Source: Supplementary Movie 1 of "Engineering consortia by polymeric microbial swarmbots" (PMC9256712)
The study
The authors enclose microbes in small cross-linked polymer capsules, designed to hold cells while letting nutrients and other molecules pass. They mix capsules carrying different strains or species in one culture and test how such mixed communities behave.

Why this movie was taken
It follows a two-species co-culture. About 1000 chitosan capsules loaded with Escherichia coli MG1655 (constitutive mCherry, red) and about 1000 loaded with Saccharomyces cerevisiae BY4742 (constitutive eGFP, green) were mixed in 1 mL of LB + SC medium and kept at room temperature (about 22 °C) on an Olympus MVX10 fluorescence microscope. It is a single view with the two colours overlaid; the capsule material itself is not labelled. The printed clock, apparently h:min:s, reads 19:20:00 in the first usable frame and 30:00:00 in the last. The methods give one picture every 30 min, but the clock and frame count suggest about 20 min. Scale bar 300 µm.

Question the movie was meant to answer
When the two species share the same medium in separate capsules, how does the signal of each change over time, and where is it found?

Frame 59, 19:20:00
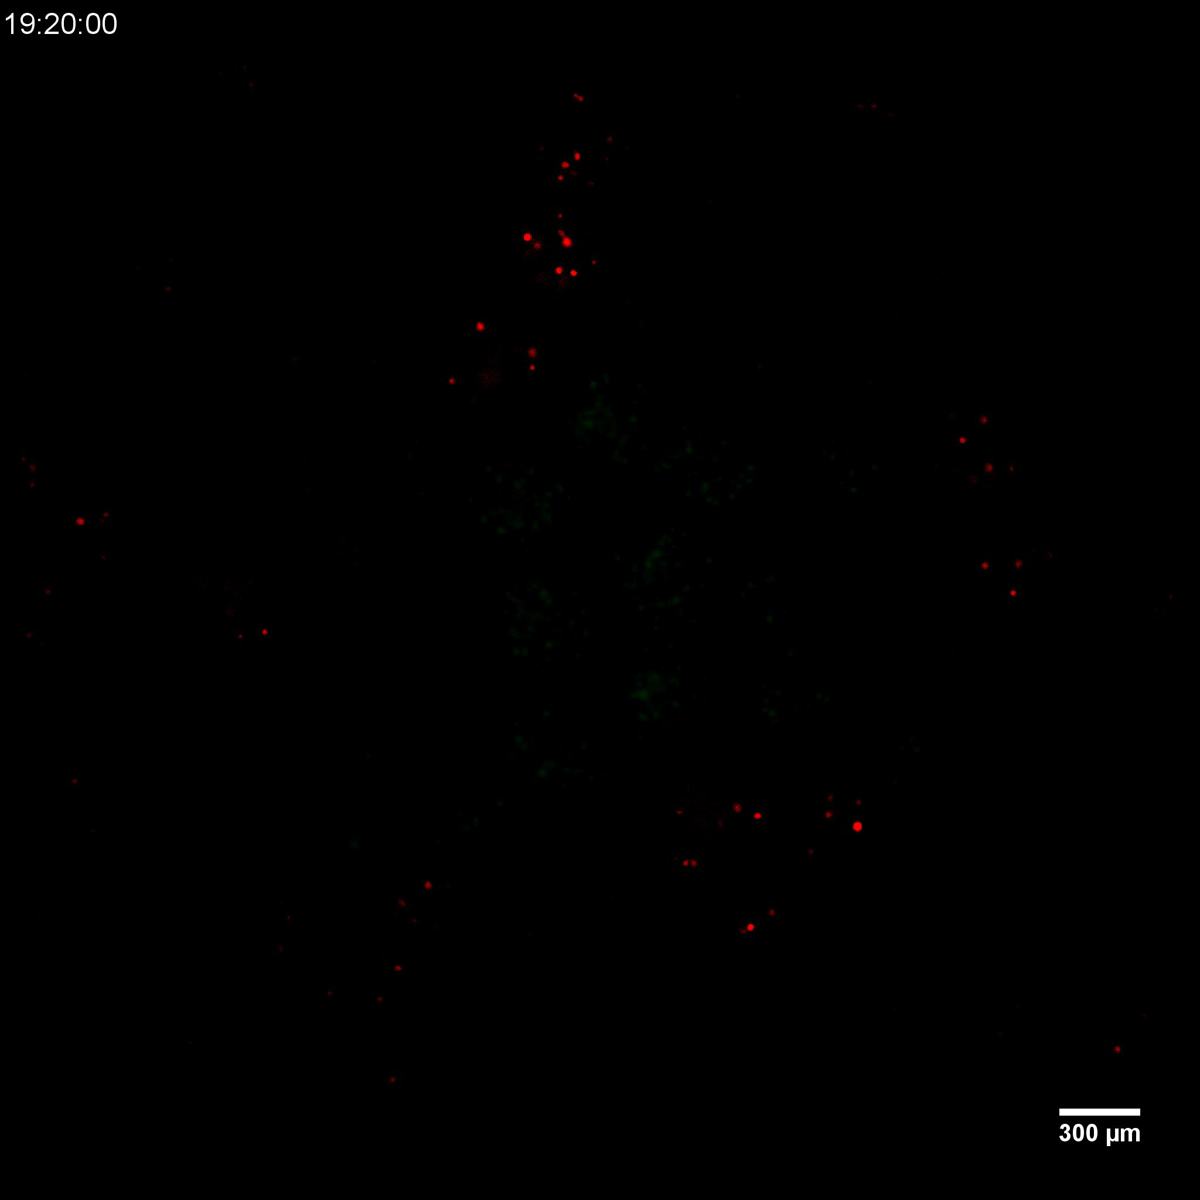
Two microbes are sharing one medium while living in separate chitosan capsules. The polymer mesh should hold the cells but pass sugars, amino acids, oxygen and wastes such as acetate and ethanol, so E. coli and yeast can compete or influence each other chemically without mixing. Free in the same broth, the faster-dividing bacterium would often overrun the yeast. The experiment asks whether both persist and grow, and whether each stays in its own compartment. Because both reporters are constitutive, rising mCherry or eGFP mainly reports more cells, though protein accumulation and maturation, which needs oxygen, also contribute.

At 19:20 both populations are present but sparse. E. coli forms compact mCherry foci, the larger ones roughly 20–35 µm across; that is far bigger than one bacterium, so they are probably microcolonies, each grown from one or a few trapped cells. Yeast gives faint eGFP specks gathered in patches about 300 µm wide, probably individual capsules holding many scattered cells or small colonies. The species occupy different places, yeast mostly in a central cluster and E. coli around it, as expected if the capsules retain them. The dimmer eGFP does not mean fewer yeast, since the two channels cannot be compared directly.

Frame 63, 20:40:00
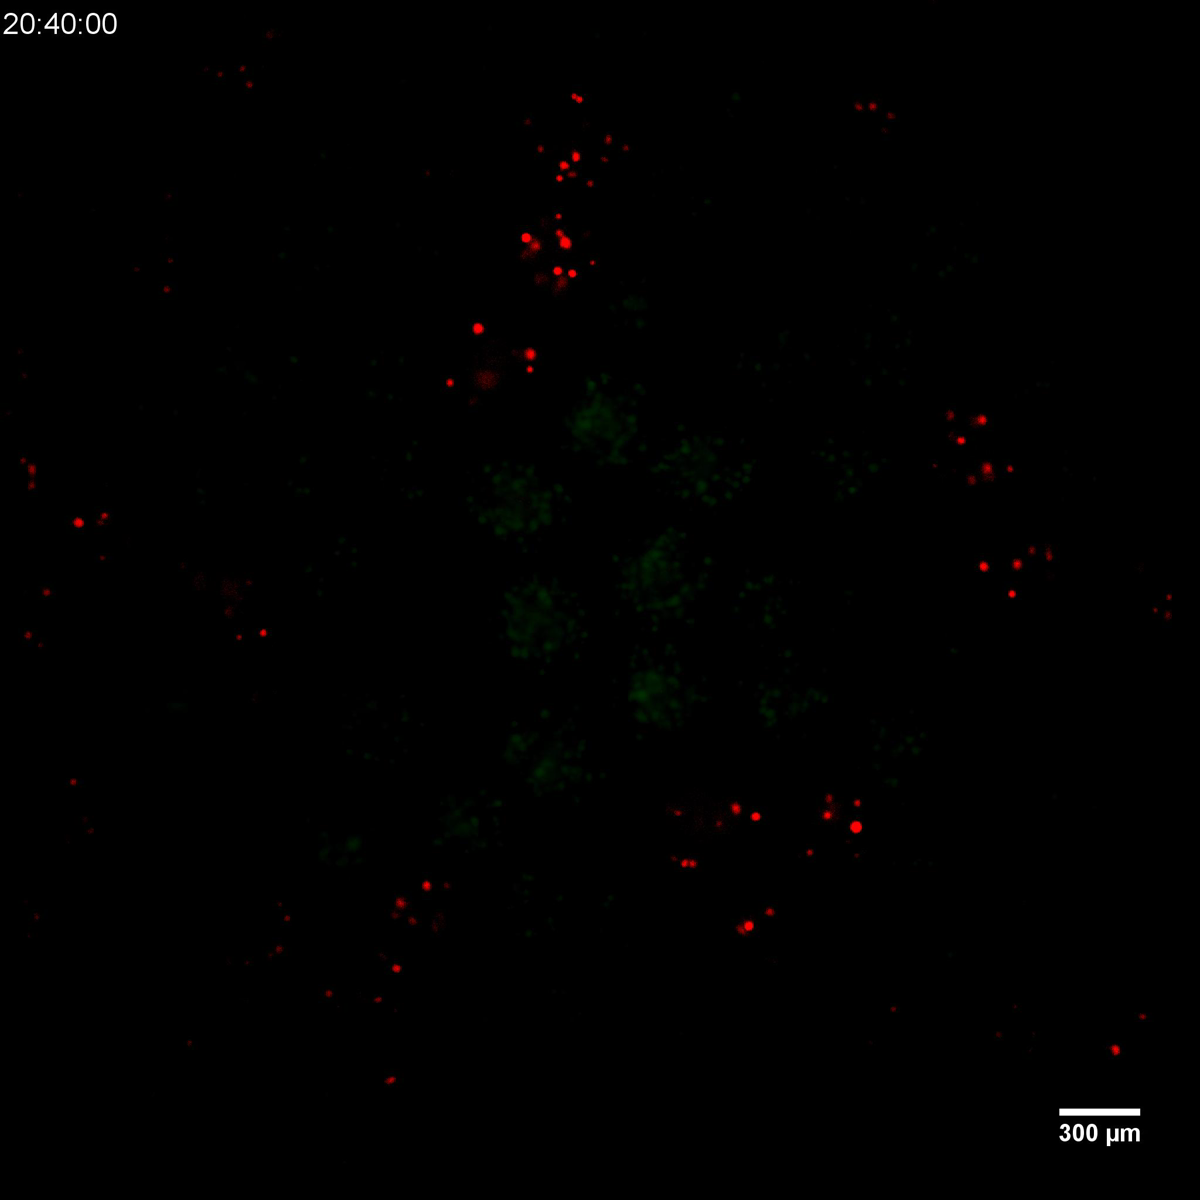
Both species are gaining signal together, so neither is visibly suppressing the other. The E. coli microcolonies brighten and the larger ones widen without moving, as expected if daughter cells stay packed against the mesh; MG1655 is normally motile, so free swimmers would not hold such fixed foci. Several foci now share areas about 300 µm wide, probably single capsules seeded at several points. Yeast patches fill in with eGFP yet keep their outlines, while faint patches emerge outside the central group.

Total mCherry rises nearly threefold and eGFP in the central yeast capsules about fourfold in 80 minutes. That is more than division alone should give: E. coli in a rich broth at 20 °C takes about 1.3 h per generation (PMC4057180), and yeast at this temperature is slower. The many newly visible foci and patches are likely existing colonies crossing the detection limit, which exaggerates the fold rise, and reporter build-up per cell could add to it. So "sparse" at 19:20 partly reflected undetected cells. A weak mCherry glow in some yeast patches at 19:40 is gone one frame later, while every E. coli colony brightens and dims with it, so it reflects the exposure, not bacteria arriving. Scattered escaped cells could still be too dim to see.

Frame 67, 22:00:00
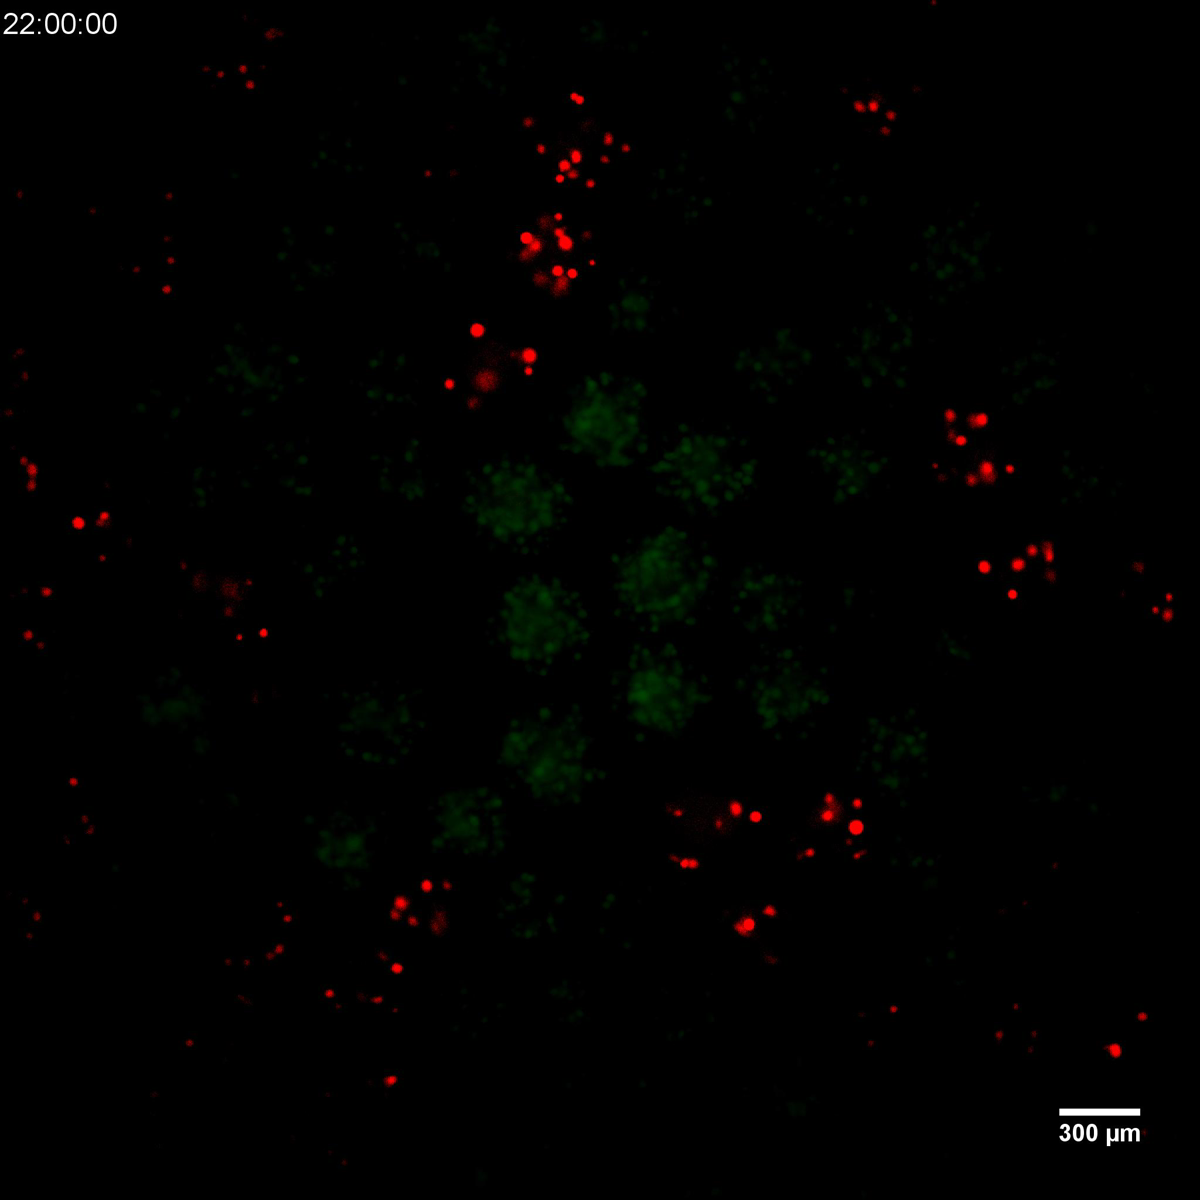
Both populations keep expanding in their own capsules, with no sign yet that shared nutrients or wastes limit either one. Yeast capsules in the central group fill in with eGFP, while new speckled patches of similar size emerge across most of the field, some among the E. coli capsules. This corrects the earlier picture of a yeast core ringed by bacteria: many outer yeast capsules were simply below detection, perhaps holding fewer cells or receiving weaker illumination.

The two species also fill their capsules differently. Yeast shows many small specks per capsule, E. coli a few compact mCherry colonies, probably reflecting how many founder cells were trapped. Dimmer E. coli colonies brighten steadily in place; the brightest look saturated, so their brightness no longer tracks growth. A yeast patch about 250 µm from a dense E. coli group still gains eGFP, arguing against strong local inhibition.

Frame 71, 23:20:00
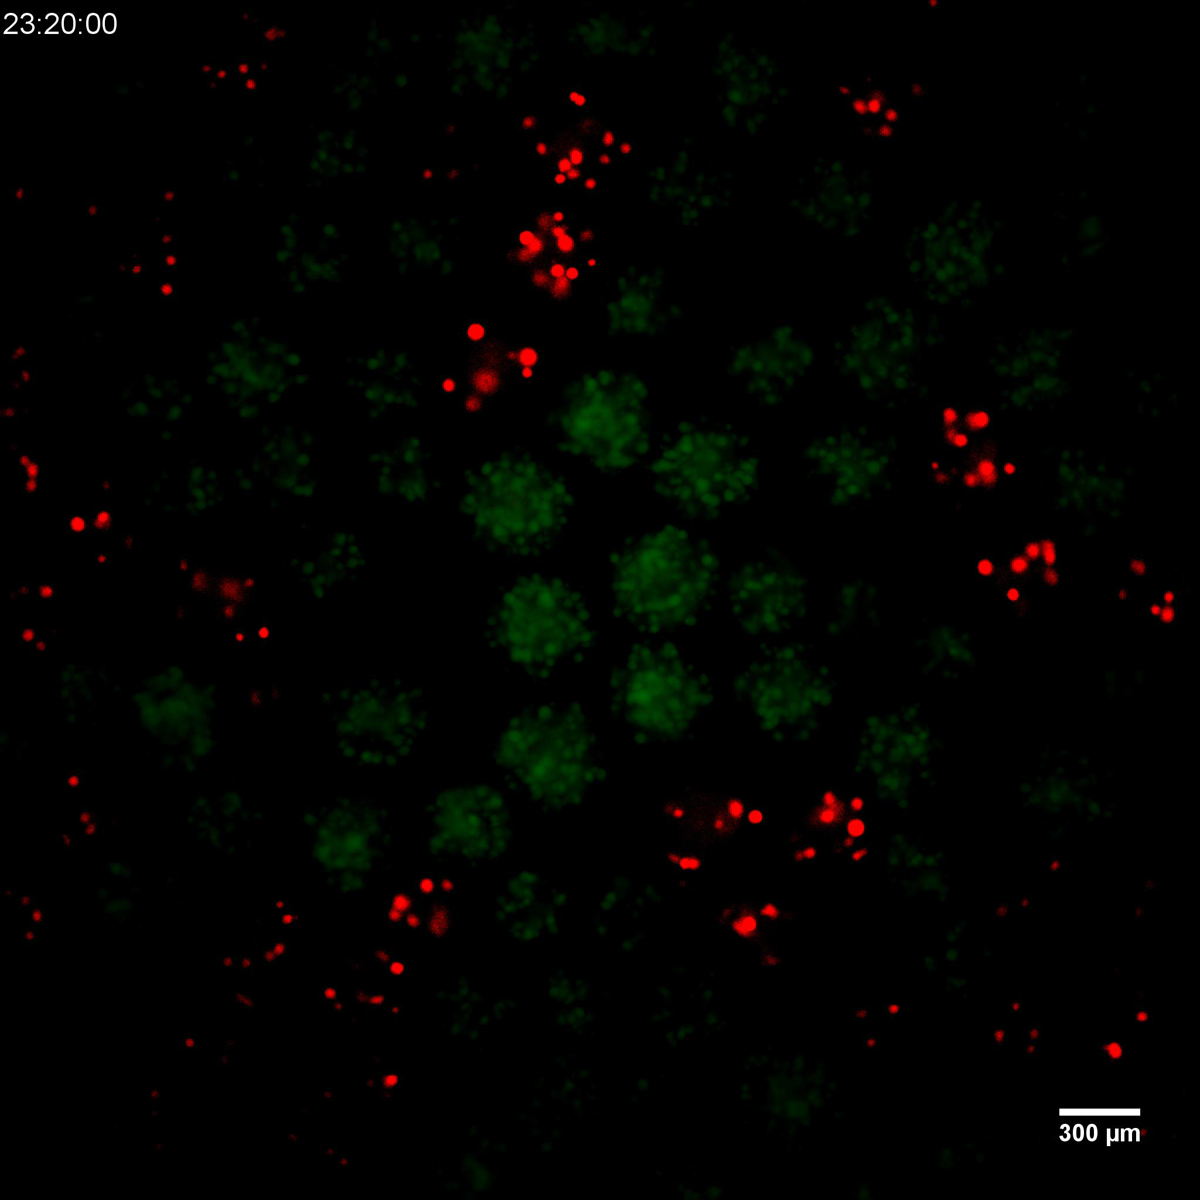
Both species are growing, and yeast now adds the larger visible share. In the central capsules eGFP roughly doubles, and their specks brighten in place and begin to merge. Many specks look about 20–35 µm across, so allowing for blur they are probably small clonal clusters of budding cells rather than single yeasts. Capsules barely seen at 22:00 now appear as separate speckled patches across the field, the fullest about 350–380 µm wide. The dark gaps between them persist, so the yeast is filling its compartments rather than colonising the broth.

E. coli has not slowed much yet. The brightest colonies are too saturated to judge, but the unsaturated ones nearly all brighten, typically about twofold, and many new foci become detectable, especially toward the margins. In 80 minutes at 22 °C a doubling is close to one ordinary bacterial generation. A faint mCherry haze also strengthens within some capsules, perhaps colonies above or below the focal plane. Both populations therefore still find enough nutrients and oxygen, and bacterial wastes are not visibly holding the yeast back, even in capsules lying beside E. coli.

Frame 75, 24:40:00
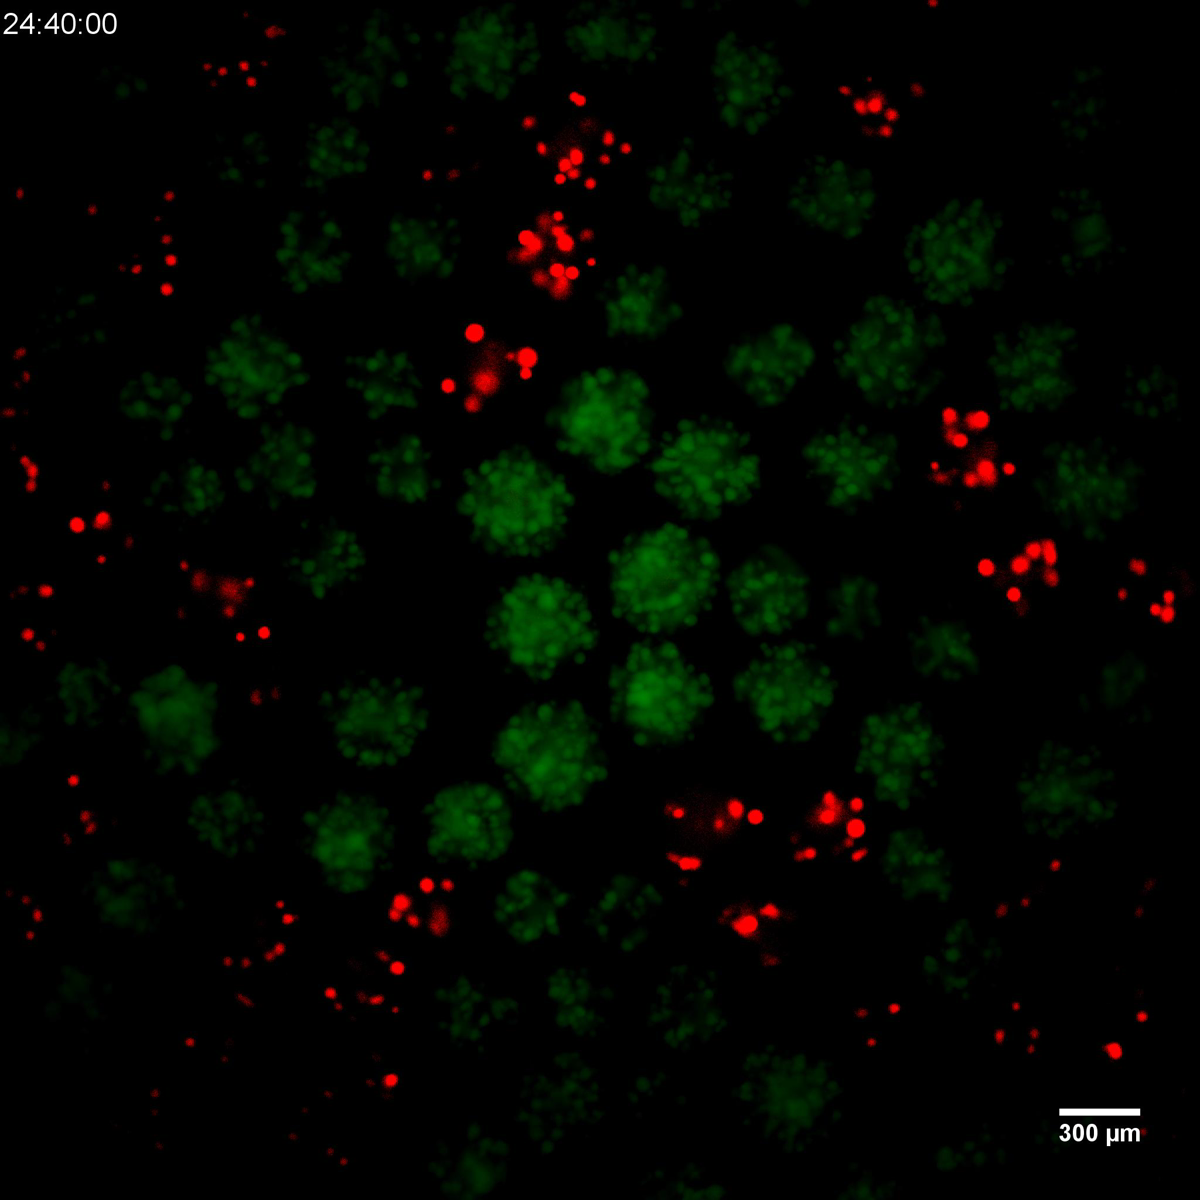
Yeast keeps growing while E. coli begins to slow, so the two populations are starting to separate in growth phase. Most unsaturated mCherry colonies still brighten, typically by about 40–55% in these 80 minutes, compared with about twofold in the previous 80, and they widen only slightly. This is slower growth, not a stop. Local crowding, low oxygen inside dense colonies, or dwindling amino acids could each be responsible. Low oxygen would also delay mCherry maturation, which needs oxygen, so part of the slowing could lie in the reporter.

Yeast gains eGFP in every capsule measured across the field, near E. coli or not, and overall about doubles, so conditions still support it. In the fullest capsules its clusters enlarge and merge, and the rim clusters now stand out, taking the outline to about 400 µm. Those rim clusters also shift outward by a few micrometres, so the yeast mass itself is starting to spread. They could lie at the capsule edge, but without a capsule label slight outgrowth cannot be excluded. Dark gaps persist between capsules, and neither species forms distinct colonies in the other's patches.

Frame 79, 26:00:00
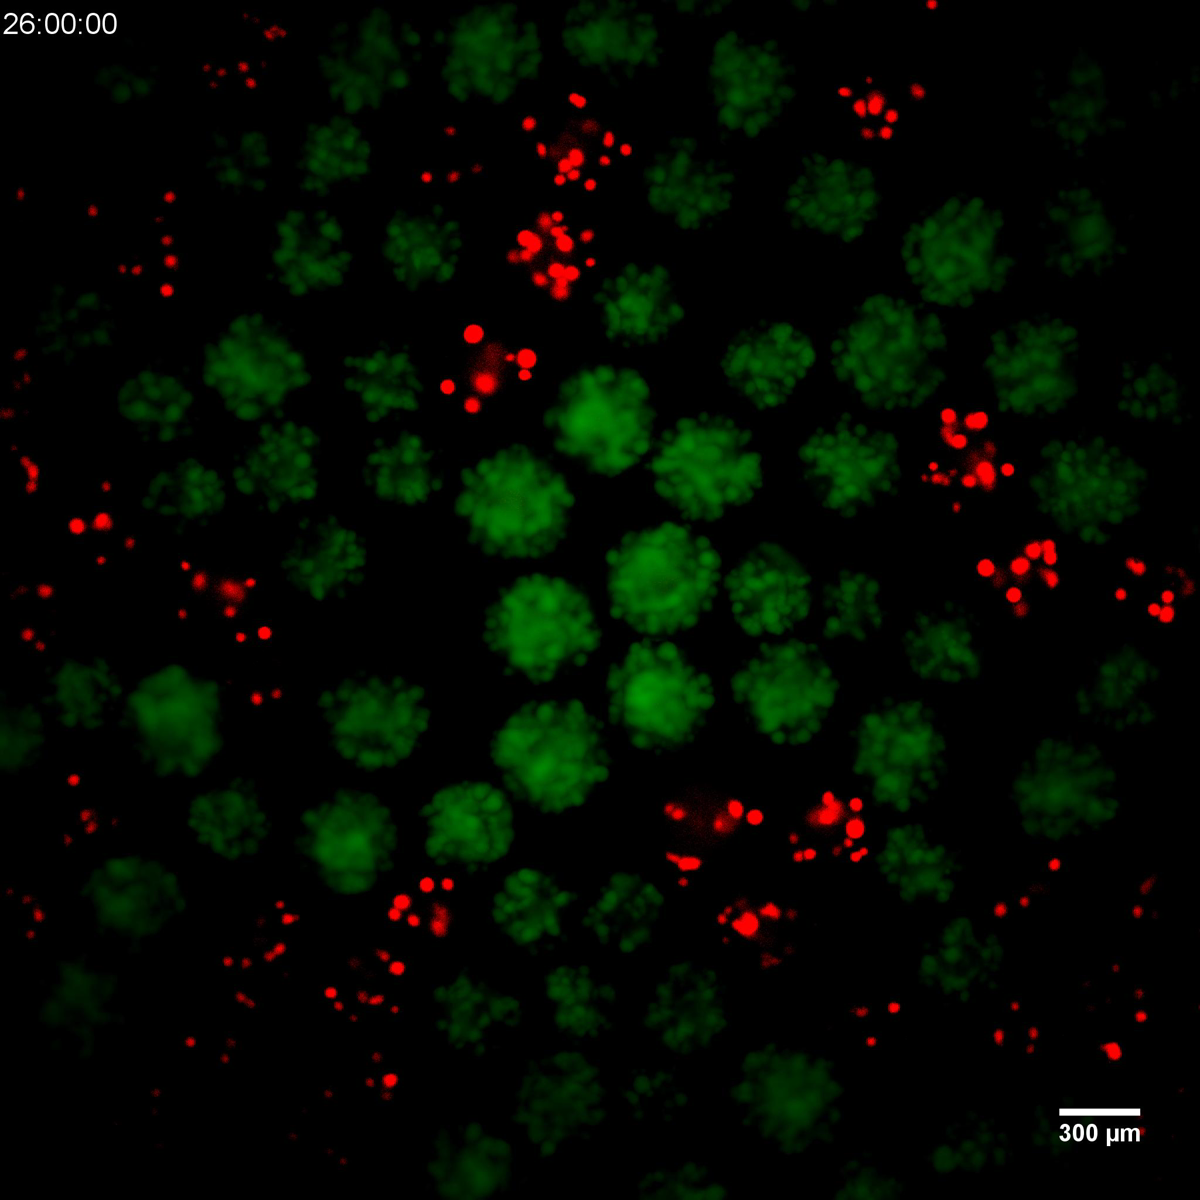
Yeast is still dividing inside its capsules while E. coli has slowed markedly. Yeast eGFP rises by about two thirds across the field in these 80 minutes. Its clusters swell, many to roughly 30–50 µm, and fuse, so cell number is growing and reporter build-up alone is unlikely to explain the gain. The fullest capsules widen by about 5% as their interiors become almost continuous, leaving knobbly rims of budding clusters that move slowly outward. Growth mostly fills space between founder clusters, though overlap through the capsule's depth exaggerates the merging. Sparser peripheral capsules keep filling too, so nutrients still reach yeast across the field.

Between 24:40 and 25:00 the focus appears to shift: some E. coli colonies brighten abruptly while others dim, and yeast interiors look smoother, so that step is not growth. After it, unsaturated mCherry colonies gain only about 12% in an hour and keep their size, apart from a few faint foci emerging at the margins. The absence of widespread dimming argues against mass lysis. Acidification by bacterial acetate and yeast metabolism could contribute to this split, since yeast generally tolerates low pH better, but pH is not measured here. The species' distinct colonies remain in separate patches.

